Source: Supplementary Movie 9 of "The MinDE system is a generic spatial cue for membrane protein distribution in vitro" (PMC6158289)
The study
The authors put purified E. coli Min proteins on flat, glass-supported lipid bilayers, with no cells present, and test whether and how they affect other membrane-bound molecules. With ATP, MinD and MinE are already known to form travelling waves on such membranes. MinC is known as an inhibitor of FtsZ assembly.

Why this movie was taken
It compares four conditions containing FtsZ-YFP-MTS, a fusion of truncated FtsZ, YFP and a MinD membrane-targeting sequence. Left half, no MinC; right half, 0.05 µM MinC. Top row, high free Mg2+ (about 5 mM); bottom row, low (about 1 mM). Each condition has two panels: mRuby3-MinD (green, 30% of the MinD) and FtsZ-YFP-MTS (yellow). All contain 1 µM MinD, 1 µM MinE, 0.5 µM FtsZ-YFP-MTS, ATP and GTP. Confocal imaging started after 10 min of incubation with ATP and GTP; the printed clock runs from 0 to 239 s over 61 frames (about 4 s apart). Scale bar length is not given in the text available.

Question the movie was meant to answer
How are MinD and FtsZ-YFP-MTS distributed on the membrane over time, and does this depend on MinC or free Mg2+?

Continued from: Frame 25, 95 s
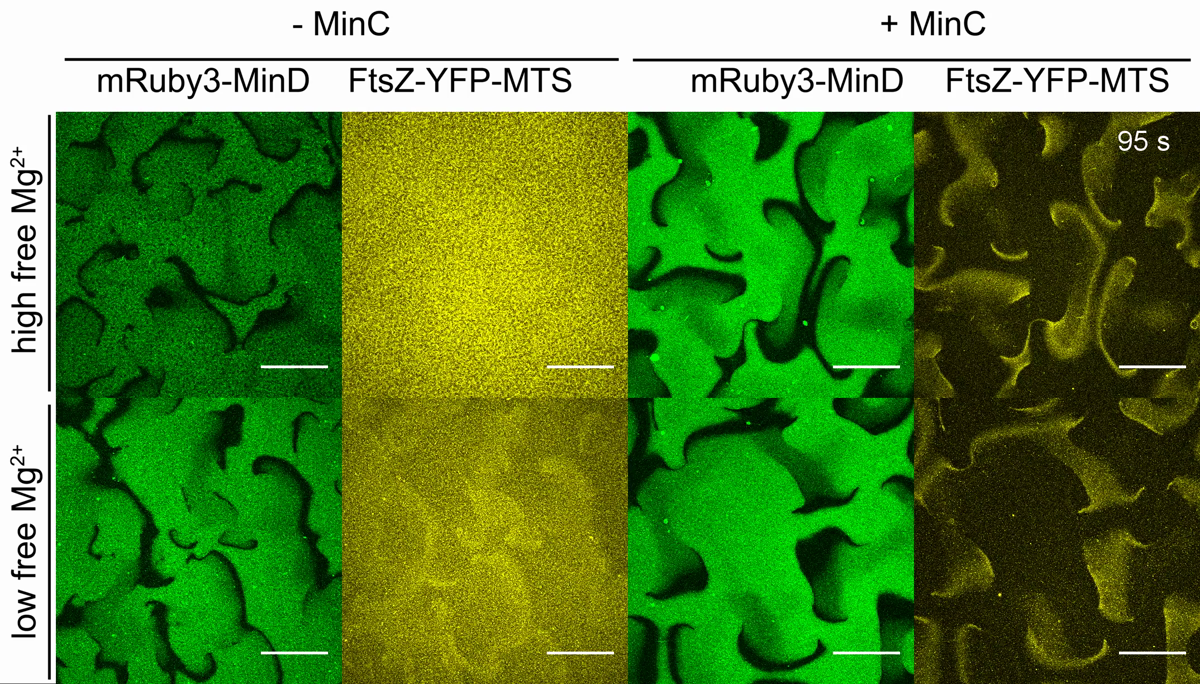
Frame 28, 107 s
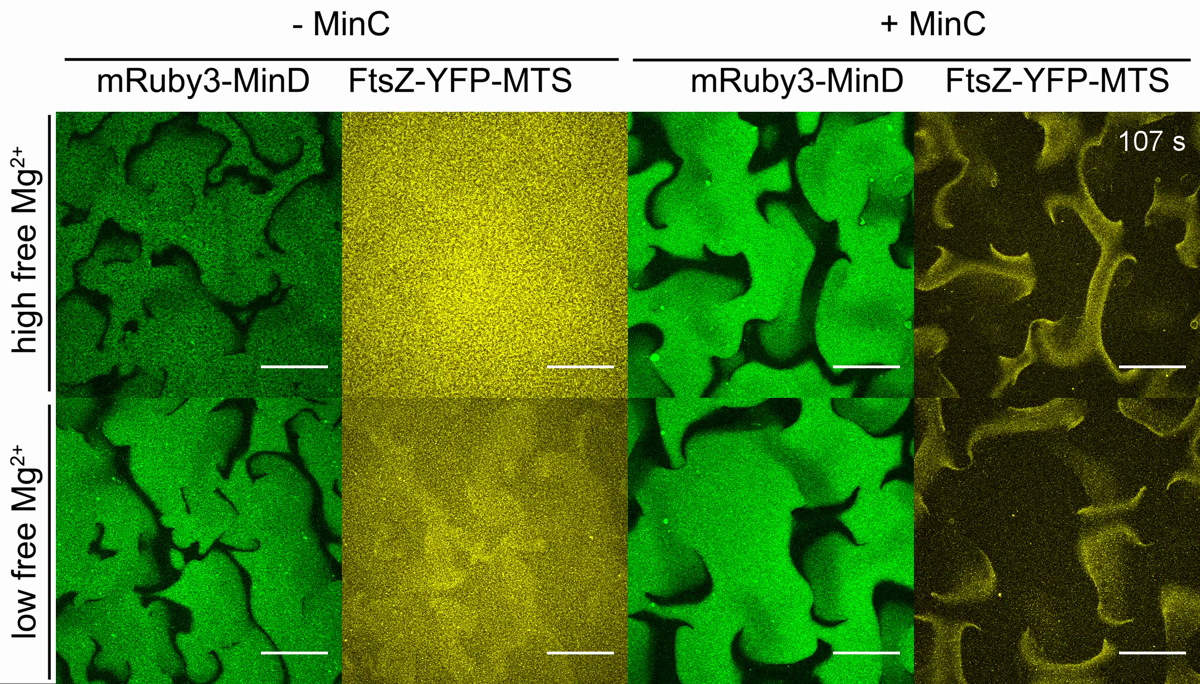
With MinC at high Mg2+, the Min waves complete their collision and FtsZ closes over the site. MinE-driven release removes the last MinD wedge, and the two FtsZ bands, still separated by a dark seam at 95 s, fuse within about 8–12 s into one branched band. MinD strips beside neighbouring gaps also break, and FtsZ joins across them, while it thins where MinD refills the inner side of the former S-shaped front.

With MinC at low Mg2+, the diagonal gap shows the opposite phase: MinD thickens across it and FtsZ falls to roughly a third of its peak excess, supporting lagged removal, probably as MinC–MinD accumulates. Just below, a MinD bridge thins and opens at one end, but a dark FtsZ seam still marks it, so binding again trails MinD release.

Without MinC at low Mg2+, central gaps merge while the hooked FtsZ patch blurs, consistent with weak, reversible displacement. At high Mg2+, fronts consume the enclosed MinD domain, and the shallow FtsZ dip over it shrinks and fades with it, so the few-per-cent response is reversible too.

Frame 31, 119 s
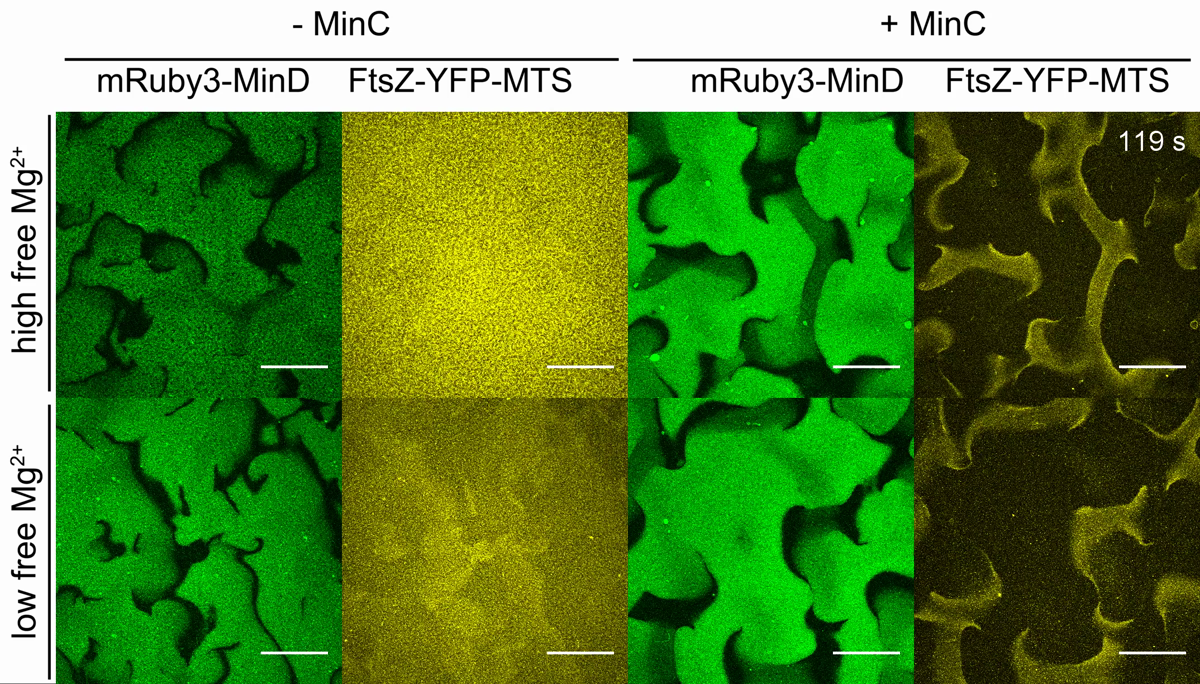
With MinC at high Mg2+, the Min waves have moved from collision to recovery. MinD returns at similar, intermediate density along the whole central channel while the dense MinD borders stay sharp and barely move. That favours binding from solution over inward creep from the sides. FtsZ still fills this partly recovered strip as a fairly even band, so modest MinD coverage alone does not evict it; removal probably needs more MinC–MinD to accumulate. Above the channel, MinE-driven release consumes a small MinD islet between gaps, and FtsZ begins to spread across the site.

With MinC at low Mg2+, the dark FtsZ seam along the last MinD bridge closes: the bridge is lost and FtsZ joins into a branched domain. The remaining FtsZ over the older diagonal gap fades almost to background as MinD thickens, completing the lagged loss there. Inside a dense MinD domain, far from any front, a faint dip in MinD appears by 119 s, perhaps the start of a new release zone.

Without MinC, MinD holes enlarge and merge. FtsZ is faintly patterned at low Mg2+ and looks even at high Mg2+, where it shifts by only a few per cent behind the fronts.

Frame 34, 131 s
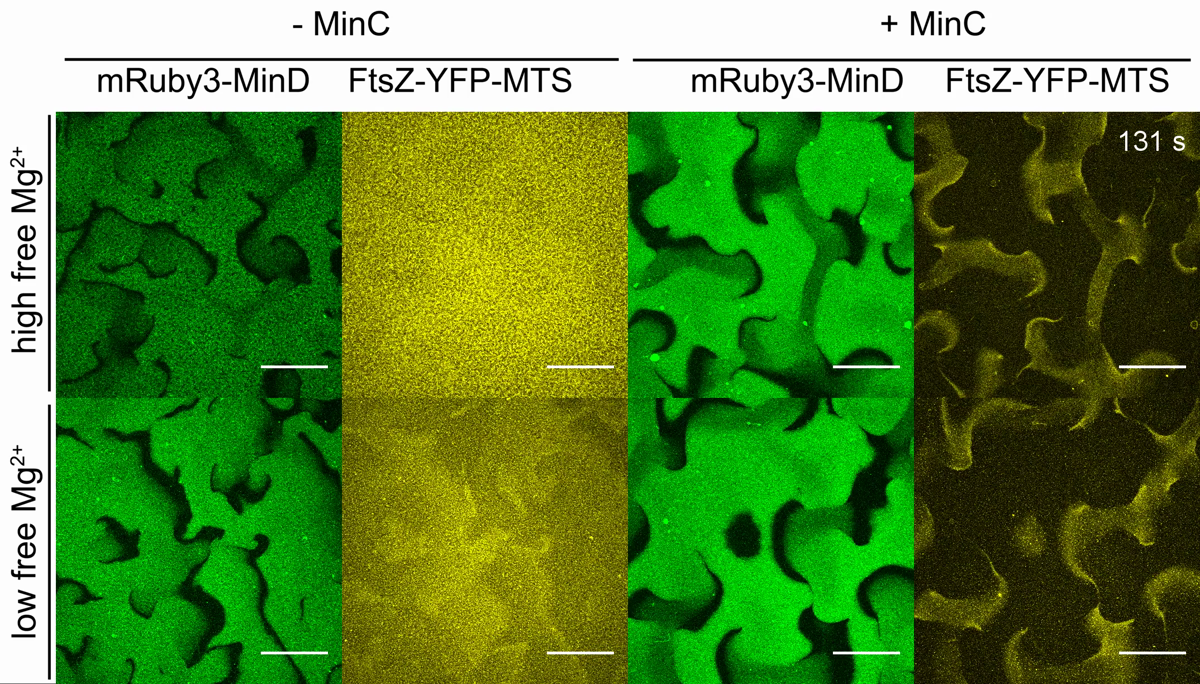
With MinC at low Mg2+, the Min system starts a new release zone inside a dense MinD domain, away from any existing front. MinD shows only a faint dip there at 119 s, opens a small hole by 123 s, and clears a sharp oval about twice as wide by 131 s. MinE has probably built up locally until release outpaced rebinding and spread outward. FtsZ follows one frame, about 4 s, behind: it is barely above background when the hole opens, a clear patch by 127 s, and at 131 s still dimmer than FtsZ in older gaps. Because no FtsZ-rich zone adjoins the hole, this supply probably comes from solution rather than lateral spread. Farther along, MinD between two gaps is lost and FtsZ becomes continuous across the site.

With MinC at high Mg2+, MinD thickens slightly along the central channel and FtsZ dims there, so the even band at 119 s was a stage of lagged removal.

Without MinC at high Mg2+, MinD refills a large hole, leaving a crescent, and FtsZ is raised by a few per cent over the refilling area, too little to see by eye; at low Mg2+, its modulation remains faint.

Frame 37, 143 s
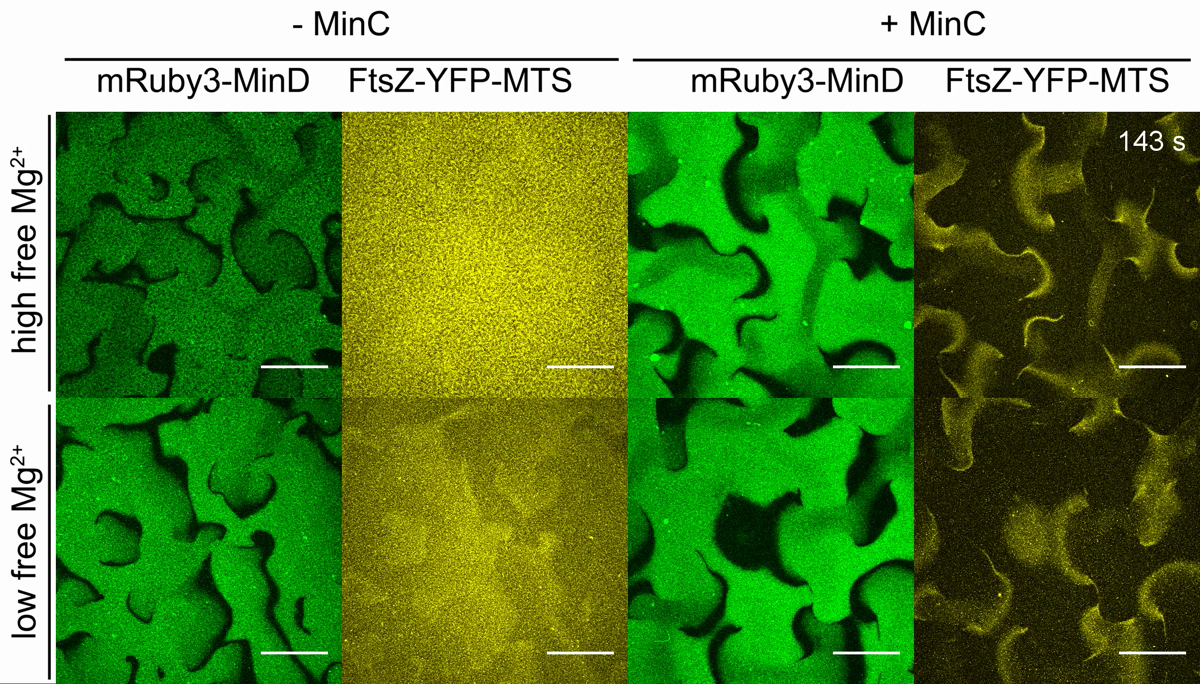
With MinC at low Mg2+, the newly nucleated MinD-free zone grows into a full wave front and collides with its neighbour. MinE-driven release keeps pushing its free edges outward at a steady rate, making the oval about 1.7 times taller in 12 s. By 135 s only a thin MinD strip separates it from the adjacent arc, and by 139 s the strip is gone. FtsZ brightens across the oval and nearly bridges to the arc's FtsZ band by 143 s, so binding again trails release. Meanwhile MinD rebinds across the middle of the large irregular gap farther along, splitting it in two, yet FtsZ still spans the refilling part.

With MinC at high Mg2+, recovery dominates. MinD thickens along the central channel as FtsZ falls to about a third of its peak excess, and a broad FtsZ zone shrinks to a thin hook along the remaining gap.

Without MinC at low Mg2+, MinD refills two holes, leaving curved gaps, while faint FtsZ patches persist over their interiors, again suggesting weak, delayed displacement. At high Mg2+, fronts consume a narrow MinD strip, and the few-per-cent FtsZ dip over it fades as it goes.

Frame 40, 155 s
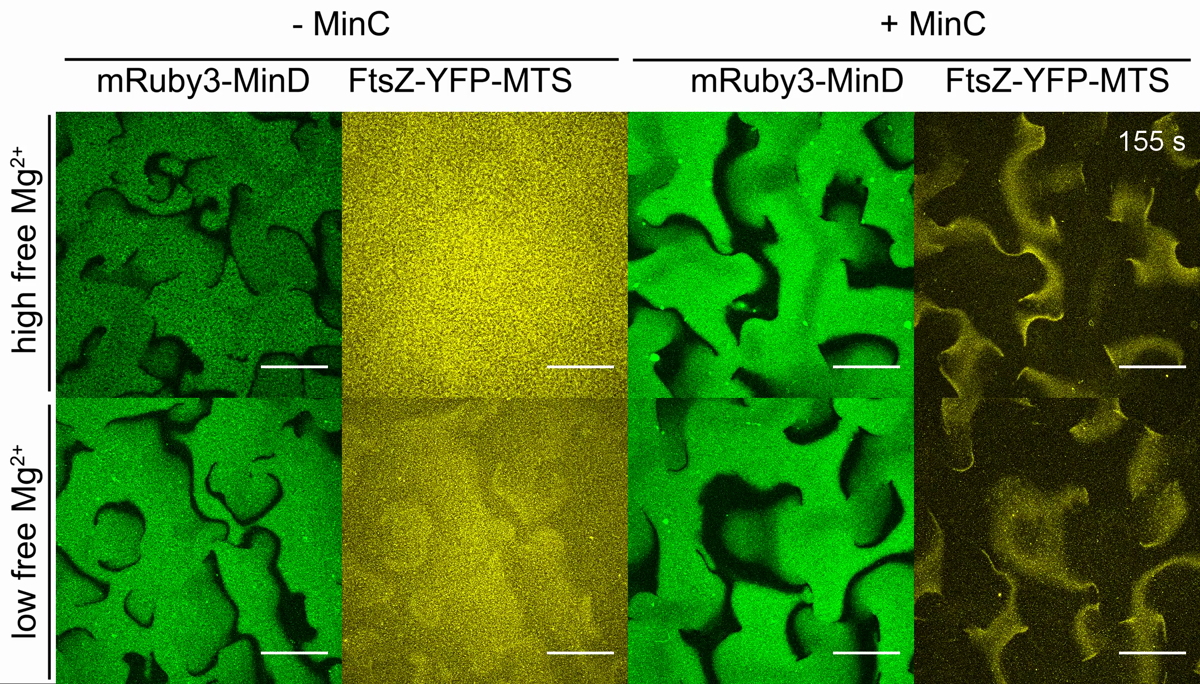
With MinC at low Mg2+, the release zone that opened at about 123 s enters its recovery phase. MinD reappears as an isolated spot in the zone's centre within 4 s, then thickens and joins the neighbouring domain, while MinE-driven release pushes the outer edge onward. The isolated start again points to binding from solution. FtsZ still covers the core at first, but by 155 s it forms a frame around a dimmer centre, so its loss follows MinD rebinding by several seconds.

With MinC at high Mg2+, fronts consume the MinD between a curved gap and a smaller one below, sparing a small islet, and FtsZ fills the joined path. In the old central channel, FtsZ fades almost completely.

Without MinC at low Mg2+, two fronts squeeze a dense MinD strip, and FtsZ is visibly lower along it than on both sides. This strengthens the case for weak displacement by MinDE alone. At high Mg2+, open front ends curl into hooks, and FtsZ looks even, with only a few-per-cent rise behind the fronts.

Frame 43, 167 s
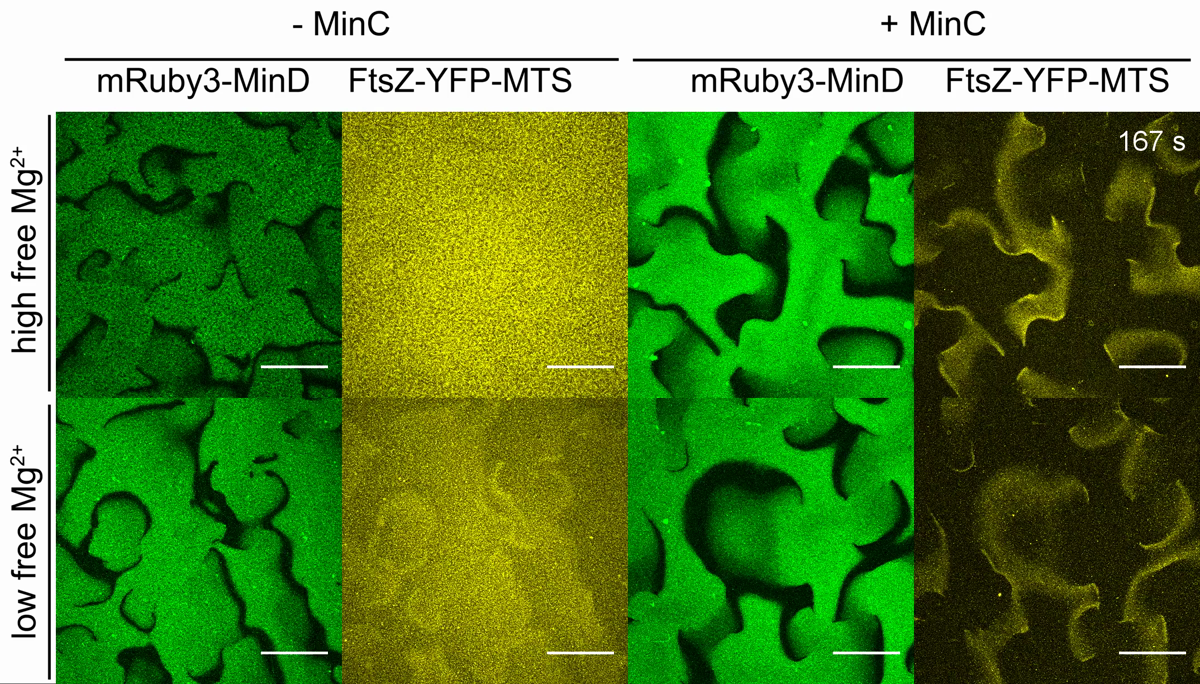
With MinC at low Mg2+, the young release zone matures into a large C-shaped wave. MinE-driven release consumes the MinD strip separating it from a thin slit-like gap by about 163 s, while MinD thickens in its core and joins the domain behind. FtsZ follows as a broad, diffuse C around a darker centre. Its edge is softer here than along the slower, older fronts, which carry sharp, bright FtsZ rims. Rim brightness may therefore depend on how long cleared membrane stays open for FtsZ to accumulate. Nearby, two gaps join as the MinD between them is lost.

With MinC at high Mg2+, the MinD islet spared earlier disappears within about 8 s. The FtsZ trace over the old central channel is essentially gone as MinD evens out.

Without MinC at low Mg2+, fronts break through the squeezed MinD strip, and faint curved FtsZ bands sharpen near moving gaps, again fitting weak displacement by MinDE alone. At high Mg2+, an enclosed MinD islet is consumed, and FtsZ looks even apart from a few-per-cent rise behind the fronts.

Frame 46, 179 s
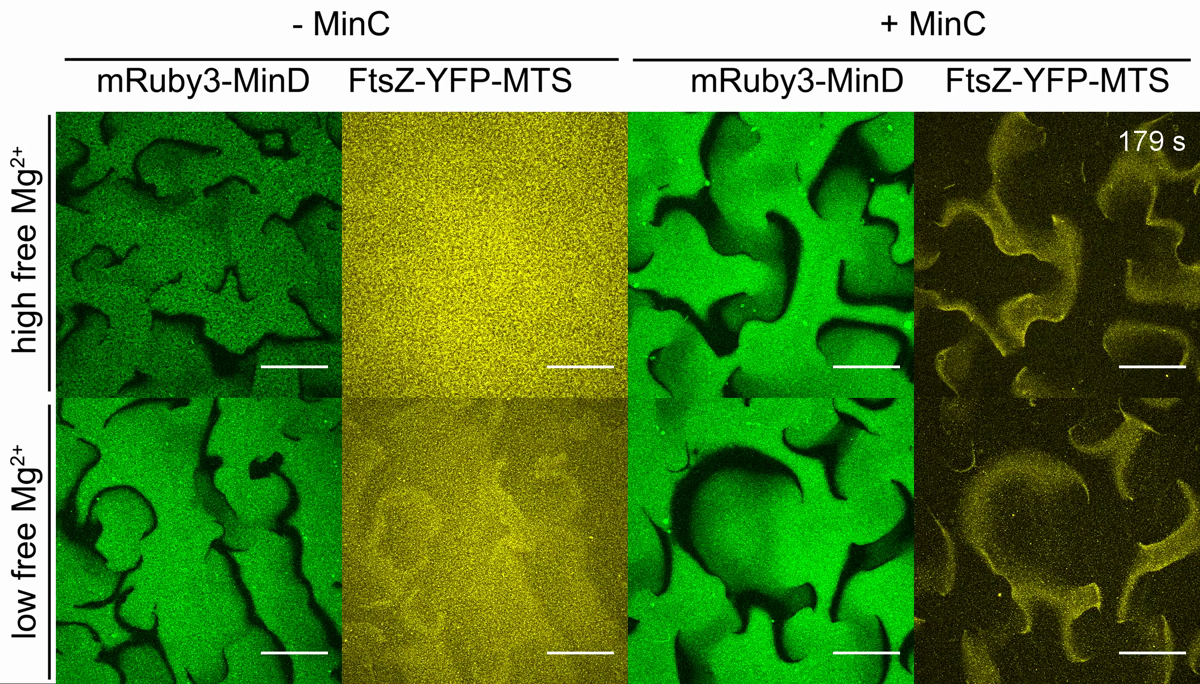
With MinC at low Mg2+, the young release zone settles into a mature travelling wave. MinE-driven release pushes its outer front into dense MinD at nearly the earlier pace, slowing by only about a fifth, while MinD thickens across the core and narrows the cleared band from behind. FtsZ thins in the core and persists as a broad arc trailing the front, still softer on its outer side than along older fronts. FtsZ is probably gained at the front and lost at the rear, so its arc moves by exchange. Nearby, a MinD wedge retreats and widens the junction of two gaps.

With MinC at high Mg2+, a slit-like gap extends until it breaks into the neighbouring pocket by about 175 s. FtsZ joins along that path, while MinD thickens inside the pocket.

Without MinC at high Mg2+, a small MinD-depleted ring appears around a MinD-containing core, probably a remnant trapped between gaps, and lower gaps merge, yet FtsZ shifts by only a few per cent. At low Mg2+, gaps lengthen and join, but FtsZ modulation remains shallow.

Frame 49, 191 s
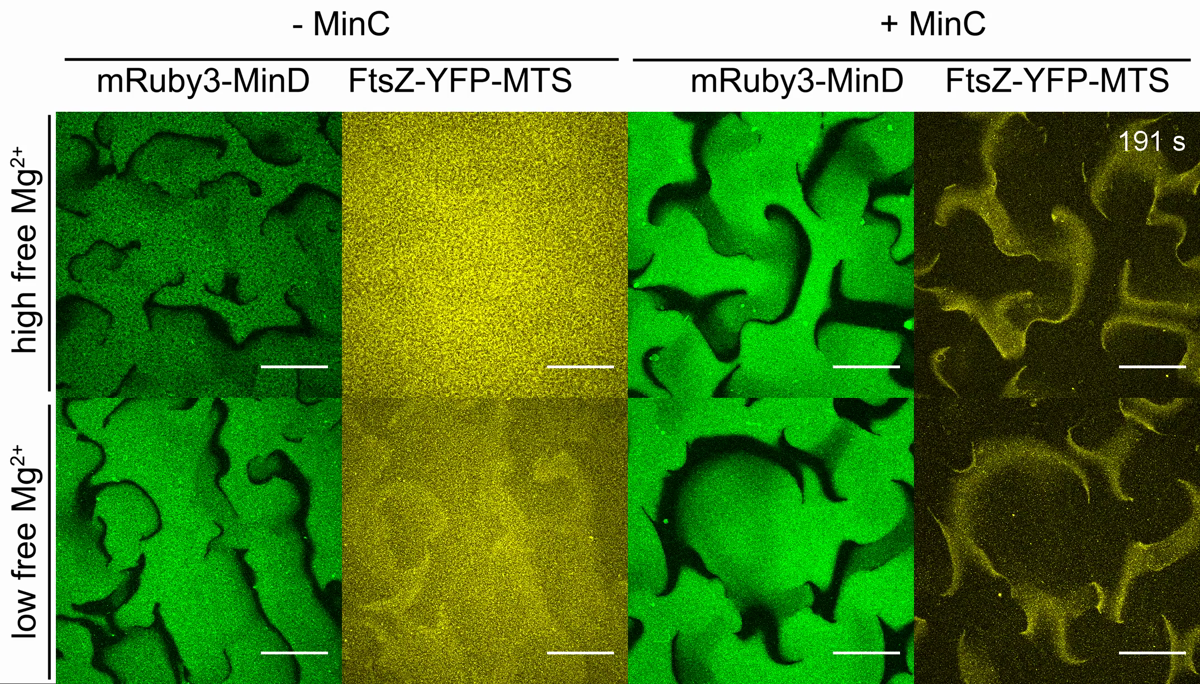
With MinC at high Mg2+, two facing Min waves annihilate. MinE-driven release from both sides thins the MinD strip between an L-shaped gap and the arched gap below it; the strip is nearly lost by 187 s and gone by 191 s. The two FtsZ bands close in, but a dark seam still separates them, so binding again trails release. Behind the neighbouring curved front, MinD thickens and FtsZ narrows toward the edge.

With MinC at low Mg2+, the large wave joins one neighbouring gap and just reaches another. FtsZ becomes nearly continuous at the first junction, while MinD evens out across the core and FtsZ there falls close to background.

Without MinC at high Mg2+, the MinD core inside the small ring disappears instead of thickening, so it was a trapped remnant being consumed. FtsZ looks even, but it is a few per cent lower over a MinD domain squeezed between two lower fronts. At low Mg2+, a faint FtsZ patch sharpens beside a hooked gap, consistent with weak displacement by MinDE.

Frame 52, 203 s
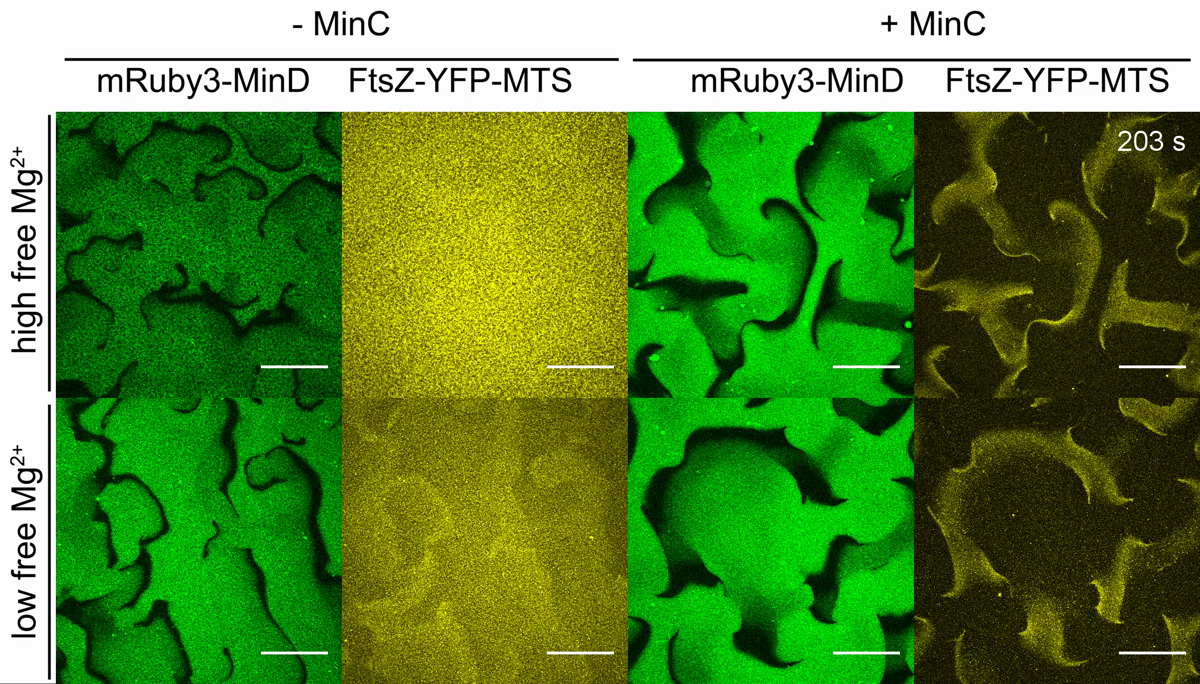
With MinC at high Mg2+, the collision site moves from release into recovery before FtsZ has finished arriving. MinD returns at low, fairly even density along the merged strip by 199–203 s, while the dark FtsZ seam closes and FtsZ becomes one broad band. FtsZ binding and MinD rebinding therefore overlap, so early MinD return does not block FtsZ; eviction probably needs more MinC–MinD.

With MinC at low Mg2+, the large wave and its neighbour finish merging. MinE-driven release shortens the MinD sliver between their gaps until it is nearly gone by 199 s, forming one thick arm that FtsZ then fills to its tip. Along the arm's inner side MinD is already rebinding.

Without MinC at low Mg2+, the hooked gap opens into a wider curl as MinD refills its interior, and the FtsZ patch there blurs and fades, consistent with weak, reversible displacement by MinDE. At high Mg2+, facing fronts consume the squeezed MinD domain and the slight FtsZ dip over it narrows with it.

